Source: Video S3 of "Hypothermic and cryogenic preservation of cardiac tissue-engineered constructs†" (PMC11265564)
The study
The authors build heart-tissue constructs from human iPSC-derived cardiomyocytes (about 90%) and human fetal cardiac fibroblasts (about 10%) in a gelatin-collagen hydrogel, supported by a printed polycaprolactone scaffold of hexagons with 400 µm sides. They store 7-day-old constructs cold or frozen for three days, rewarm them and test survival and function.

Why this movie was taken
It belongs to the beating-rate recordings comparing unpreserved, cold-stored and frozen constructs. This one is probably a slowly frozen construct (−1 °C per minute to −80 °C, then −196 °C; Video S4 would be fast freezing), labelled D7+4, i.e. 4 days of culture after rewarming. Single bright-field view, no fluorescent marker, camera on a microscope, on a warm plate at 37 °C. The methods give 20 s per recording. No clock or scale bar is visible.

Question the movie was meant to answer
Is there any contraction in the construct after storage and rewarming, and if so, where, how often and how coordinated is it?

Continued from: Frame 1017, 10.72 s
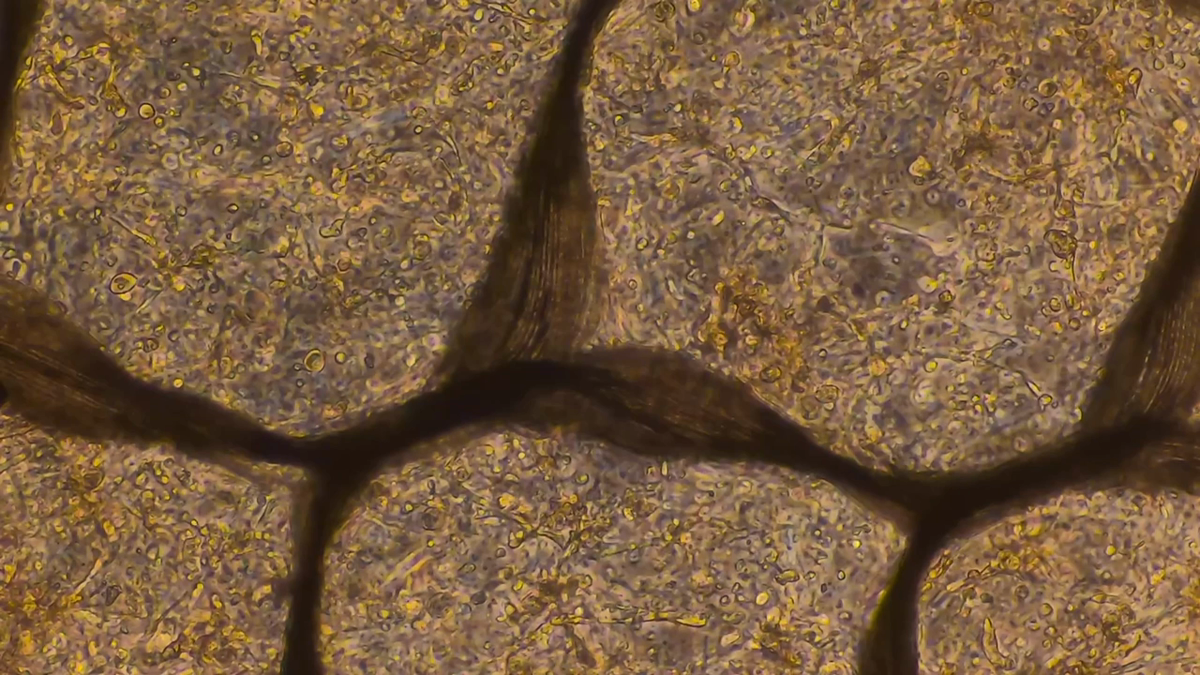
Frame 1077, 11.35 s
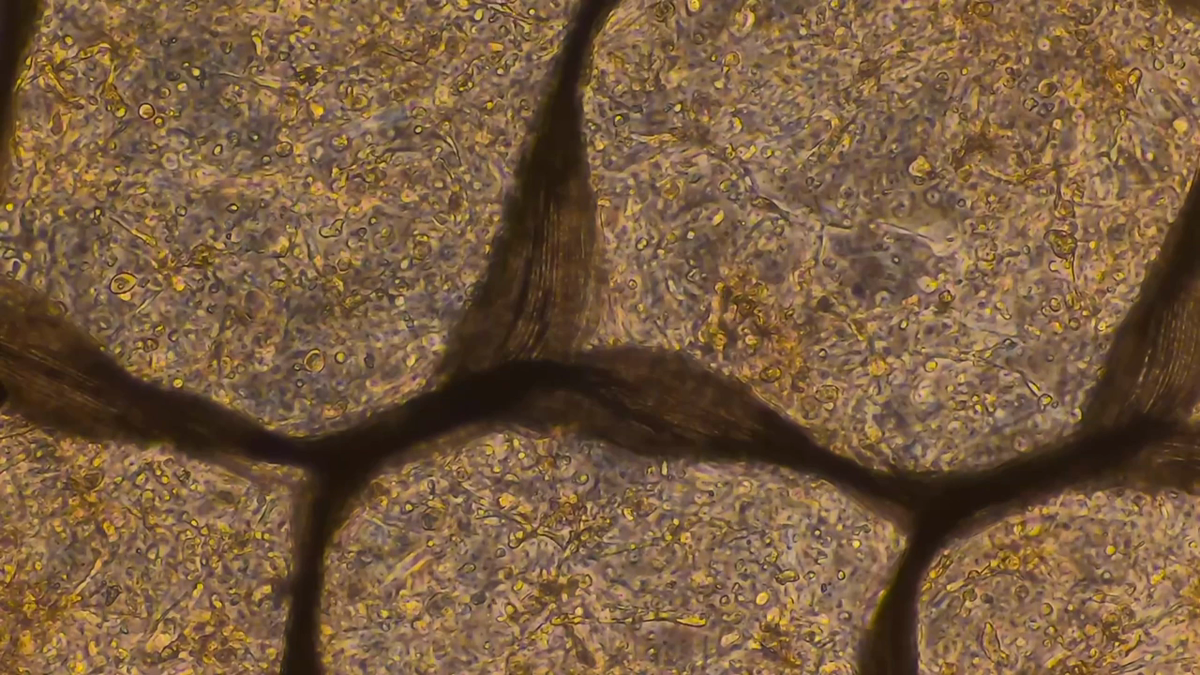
Three patches in different places start a beat in these 0.6 s. The rod-like cell in the pore across the leaning wall shortens at about 10.7 s, the spindle cell beyond the junction at 11.2 s, and a stubby cell beside the rod at 11.25 s. Around the three-way junction the other cells stay still.

The rod and its close neighbour are telling. They lie side by side, yet contract half a second apart and at different rates, so no polymer wall is needed to separate two rhythms. The scaffold may still block conduction between pores, but it can't be the main reason the tissue is unsynchronised. More likely, neighbouring cardiomyocytes lack effective junctions, or have gel, dead cells or fibroblasts between them. Intact polymer contact in every pore therefore tells us little about electrical continuity.

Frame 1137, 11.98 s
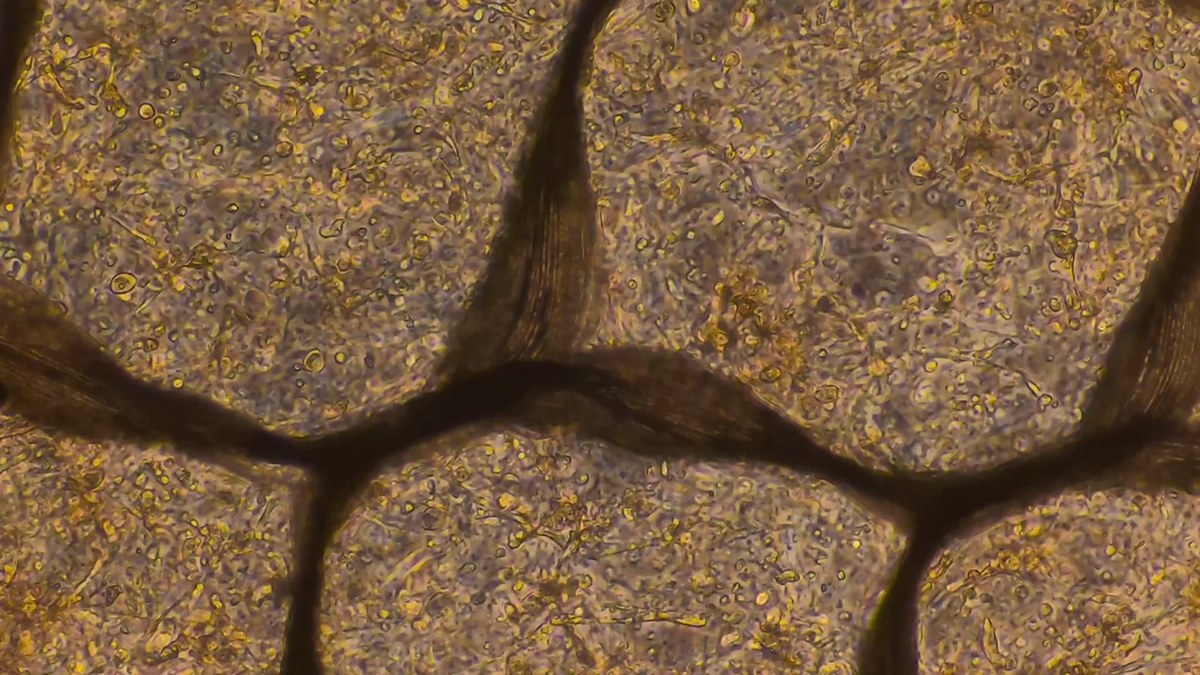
Many patches contract in these 0.6 s without forming one beat. The buried group leads at about 11.4 s, with the strip against the leaning wall; the small bright cell and the oval cell follow near 11.5 s, and the hooked strand and dense cluster at 11.7 s.

One pair may be linked. The strip by the leaning wall and the hooked strand share a period near 1.77 s, and the strand has followed the strip by about 0.3 s at each beat so far. A slow conducting path could do that, but so could two similar pacemakers. In mouse co-cultures, fibroblasts joined cardiomyocytes electrically yet did little to stabilise or synchronise them (PMC3123623). Fibroblast bridges could therefore explain weak, slow links amid general asynchrony, though neither their identity nor coupling is visible here.

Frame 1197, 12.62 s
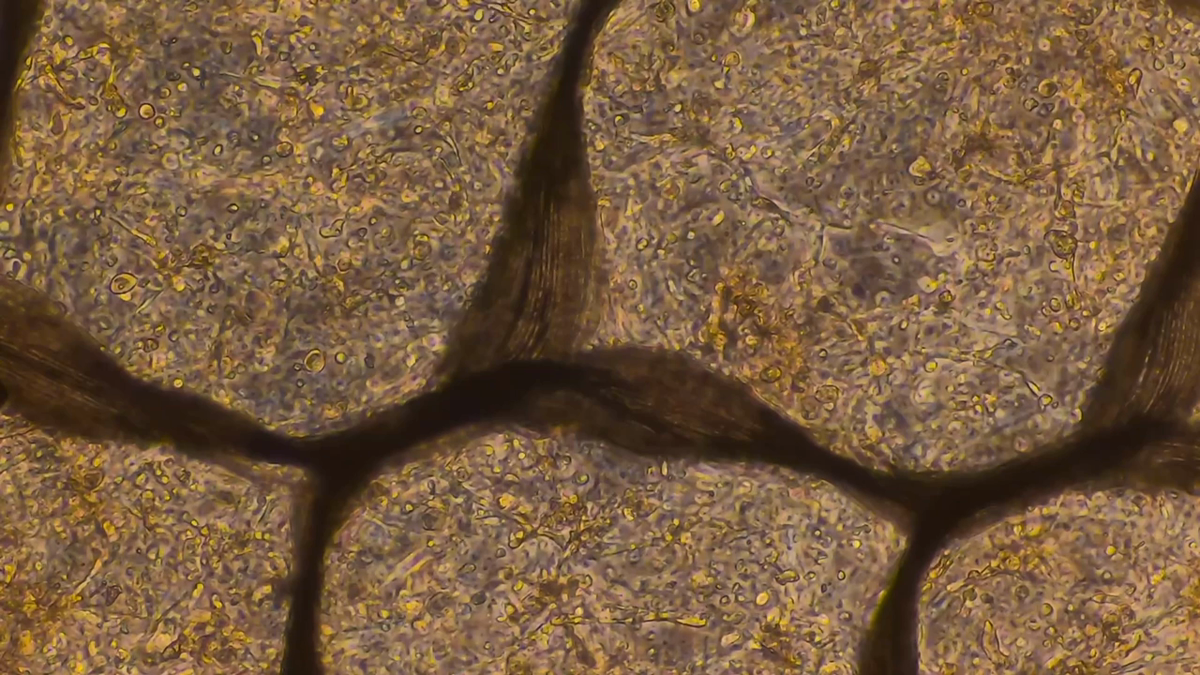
Four patches begin a contraction in these 0.6 s: the spindle cell beyond the junction at about 12.3 s, the buried group across the leaning wall at 12.4 s, an elongated cell in the pore diagonally across from the cluster's at 12.5 s, and a rounded cell across the polymer from the cluster at 12.6 s. The dense cluster is relaxing.

The separate rhythms don't by themselves show what freezing did. There is no earlier recording of this tissue, and the unpreserved construct filmed in the same study also beats at several different rates across its field. Asynchrony may therefore belong to the young tissue as built, with cells spread through gel, rather than to freezing. In that control field a larger share of tissue moved, which would fit loss of working cells after freezing, but one field each, filmed at different settings, is weak evidence.

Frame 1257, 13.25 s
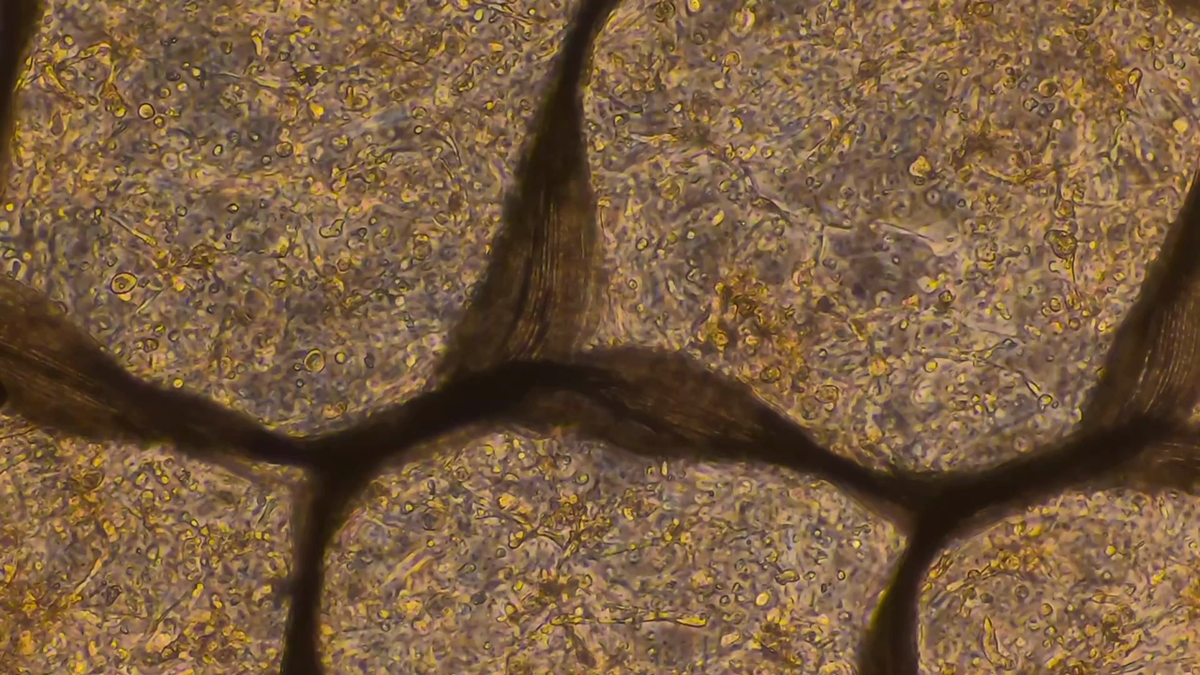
By chance eight patches contract within about 0.3 s, in three pores: the compact cell and the small bright cell near 12.85 s, the dense cluster at 13.0 s, then the strip by the leaning wall, the rod-like and oval cells across that wall, and others near 13.1 s. The fastest patches, the spindle cell and the buried group, stay out of it. Patches with unequal periods must sometimes line up like this, so it is not evidence of a shared beat.

The matrix still carries force locally. Gel and small cells next to an active cell are pulled and spring back, and no cracks or gaps are visible, so the gel hasn't failed grossly. Finer damage remains possible: in fat-derived cell sheets, freezing disturbed collagen organisation and lowered stiffness (PMC11732602). Such damage could weaken longer-range pulling, but bright field cannot show it.

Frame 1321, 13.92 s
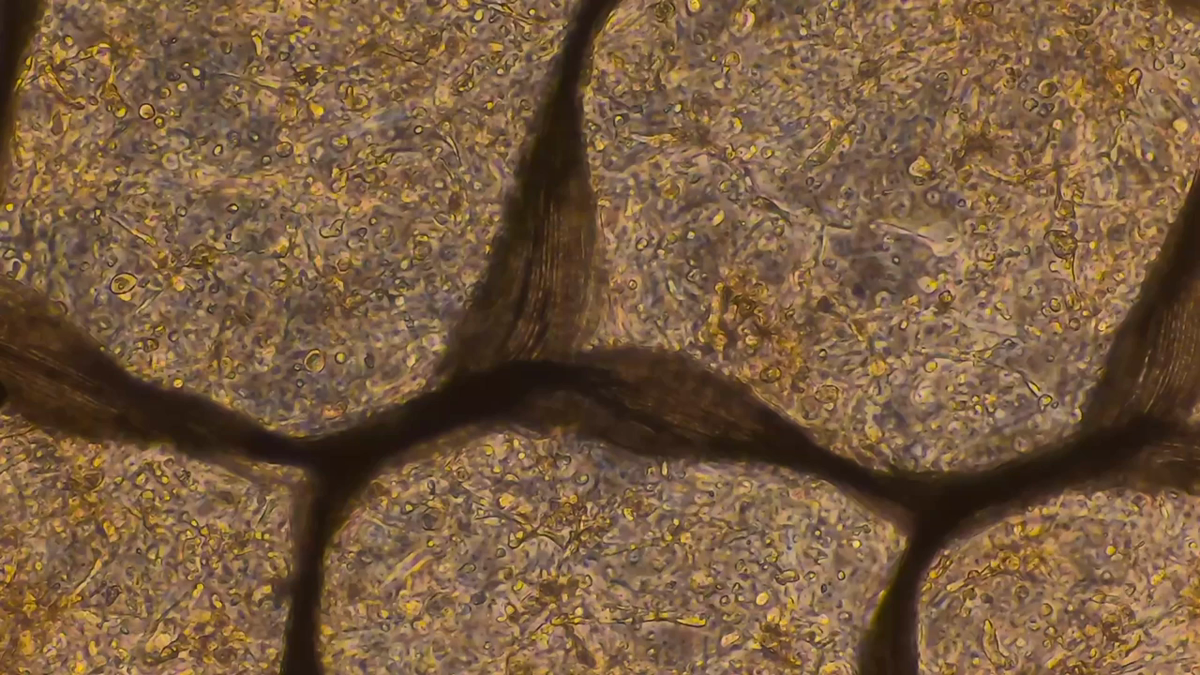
Three patches in three pores contract close together in these 0.7 s: the buried group across the leaning wall at about 13.4 s, the hooked strand in the cluster's pore just after, and the spindle cell beyond the junction at 13.5 s. Their periods, about 1.0, 1.8 and 1.1 s, are too different for this to be one beat. The dense cluster, the long branching process and the fan-shaped cell are still.

That cells fire unprompted says something about their membranes. Human iPSC-derived cardiomyocytes have almost negligible IK1, the potassium current that holds adult ventricular cells at a steady resting potential (PMC4315032), so pacemaker currents and calcium cycling can drive them to threshold. The beating cells here probably remain immature in this way. Silent neighbours could in principle be more mature yet excitable; a pacing test would tell them from dead ones.

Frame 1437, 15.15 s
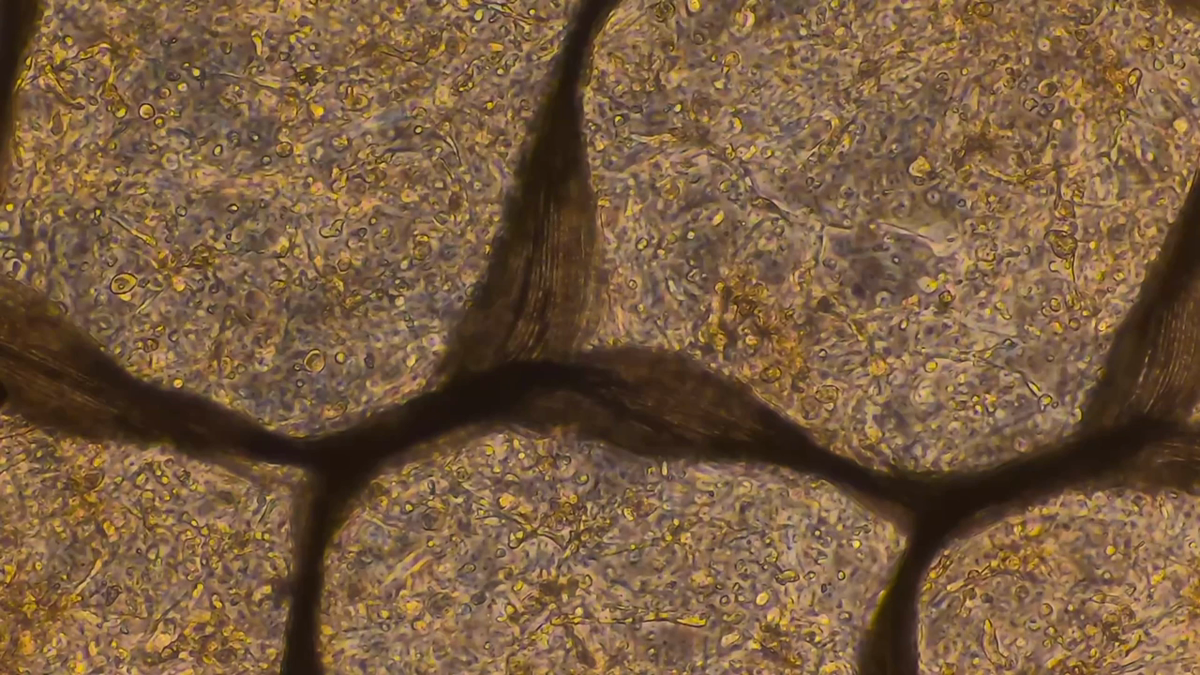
Nearly every regular patch beats once in these 1.2 s. The small bright cell leads at about 14.2 s, the dense cluster and an elongated cell in the pore diagonal to it follow at 14.4 s, the buried group and oval cell across the leaning wall at 14.5 s, the spindle cell beyond the junction at 14.7 s, and the strip against the leaning wall at 15.0 s.

Repeated contraction and relaxation need ATP for myosin, for calcium pumping and for the sodium-potassium pump. These cells keep a steady size of beat, so their mitochondria or glycolysis are meeting that demand, and severe energy shortage can't be their limit. In still cells, falling ATP could open KATP channels and suppress firing, but cells starved for four days would probably have died or recovered. The movie measures neither ATP nor membrane potential.

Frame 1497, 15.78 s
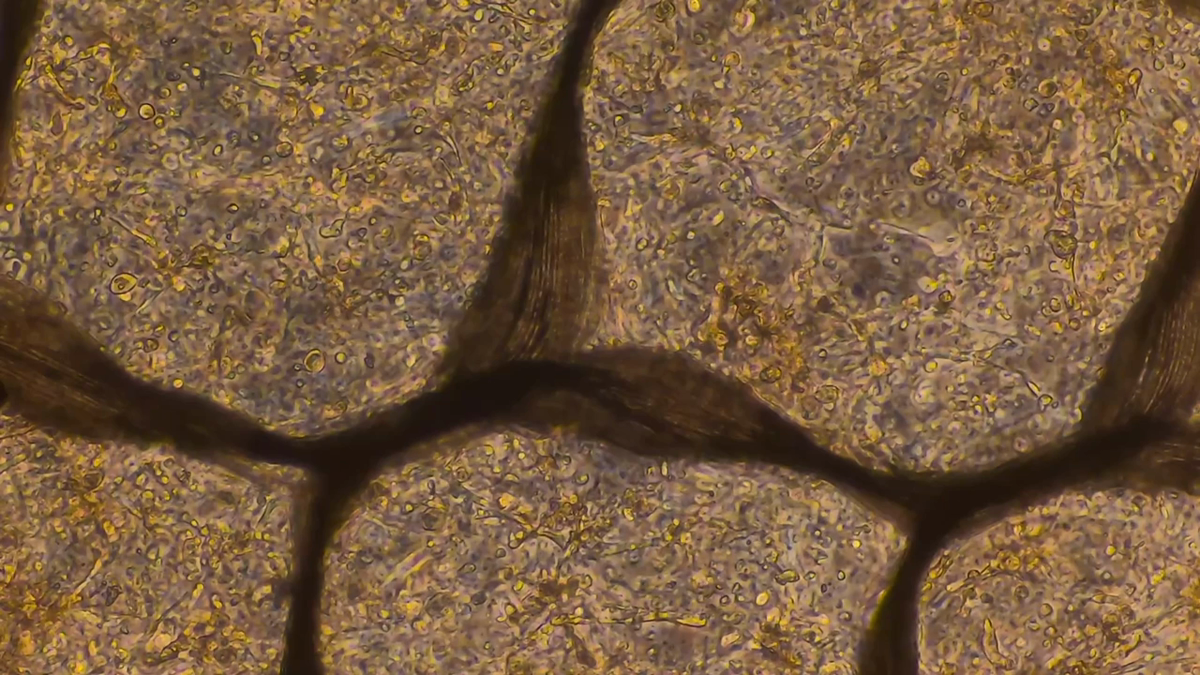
The dense cluster contracts again at about 15.7 s: its wall-side cells draw together and a thick upright strand within it is tugged. The hooked strand in the same pore beats earlier, at 15.25 s, and the buried group across the leaning wall at 15.5 s. The long thin process and the fan-shaped cell farther off don't bend.

The cluster therefore contains living, excitable cardiomyocytes, even if some of its rounded bodies are dead cells or debris. Crowding probably helps: touching cells can form gap junctions and pull together, so their parts move in phase at one steady rate. In other work, too, clustered stem-cell-derived cardiomyocytes settle on a shared rhythm, whereas isolated ones differ widely (PMC8178324). The force still fades before reaching the fan-shaped cell, so even this patch doesn't move the pore as a whole.

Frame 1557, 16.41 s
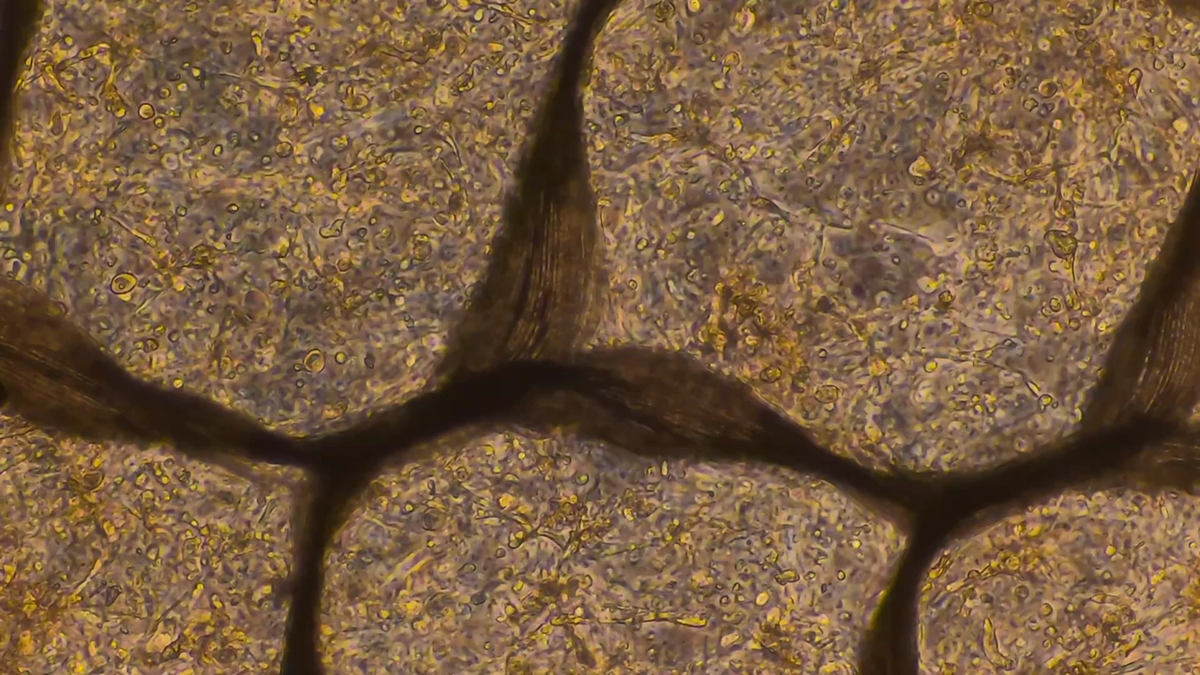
Four patches contract in these 0.6 s: the spindle cell beyond the junction at about 15.8 s, the oval and rod-like cells across the leaning wall just before 16.1 s, and an elongated cell in the pore diagonal to the cluster's at 16.2 s. The dense cluster is finishing its beat, and the fan-shaped cell and its thin process remain still.

The slow cells differ from the fast ones in steadiness. The compact cell between cluster and mid-pore has paused for more than 3 s since its last beat, and its recent gaps have ranged from about 2.2 to 3.6 s, whereas the spindle cell hardly varies. An unsteady clock could reflect a resting potential near threshold, weaker calcium cycling or damage; occasional failure to fire is another possibility. The movie gives only the timing, so the cause is open.

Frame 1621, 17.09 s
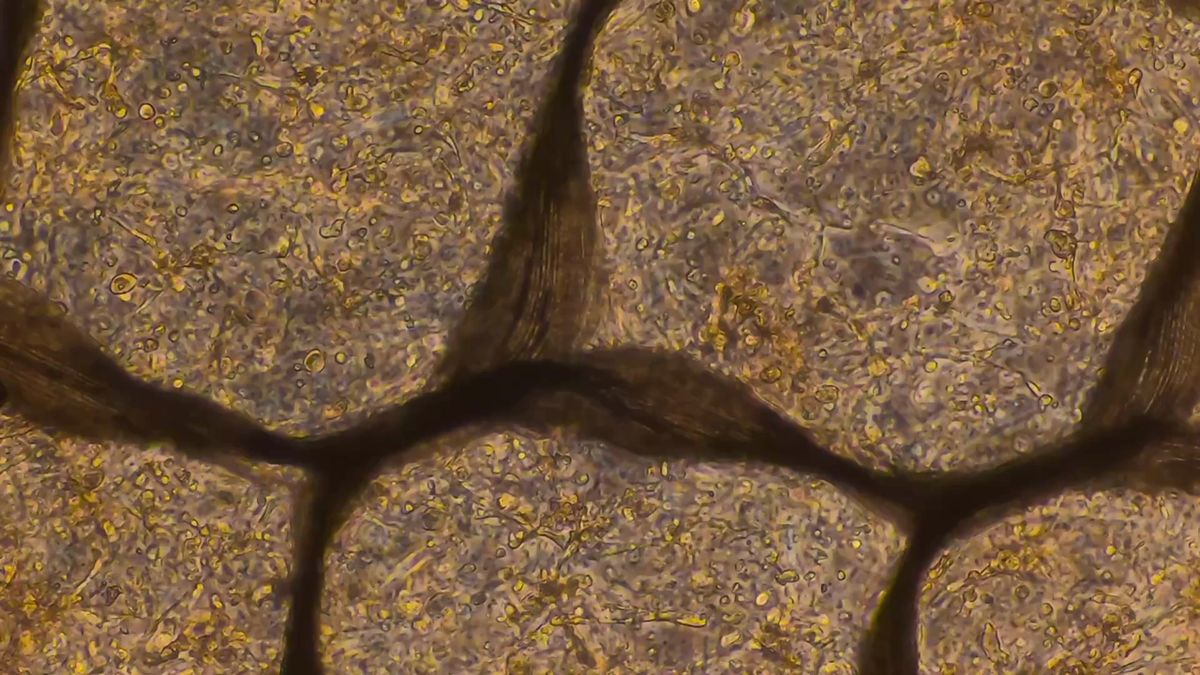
Most patches fire in these 0.7 s. The compact cell breaks its pause at about 16.5 s, with the buried group across the leaning wall; the strip against that wall follows at 16.7 s, and the spindle cell beyond the junction and the hooked strand at 16.9 to 17.0 s. The small bright cell starts last, near 17.1 s. The fan-shaped cell and long branching process stay still.

Visible shortening means the whole chain works in these cells, from firing and calcium release to troponin, myosin and attachment to the gel. In other injured heart muscle, calpain cuts troponin and anchoring proteins, so calcium rises with little force; that is not the state of the beating cells, though milder damage would go unseen. It remains possible for silent cells. Calcium transients without movement in them would point to failed sarcomeres, and none to failed firing or death.

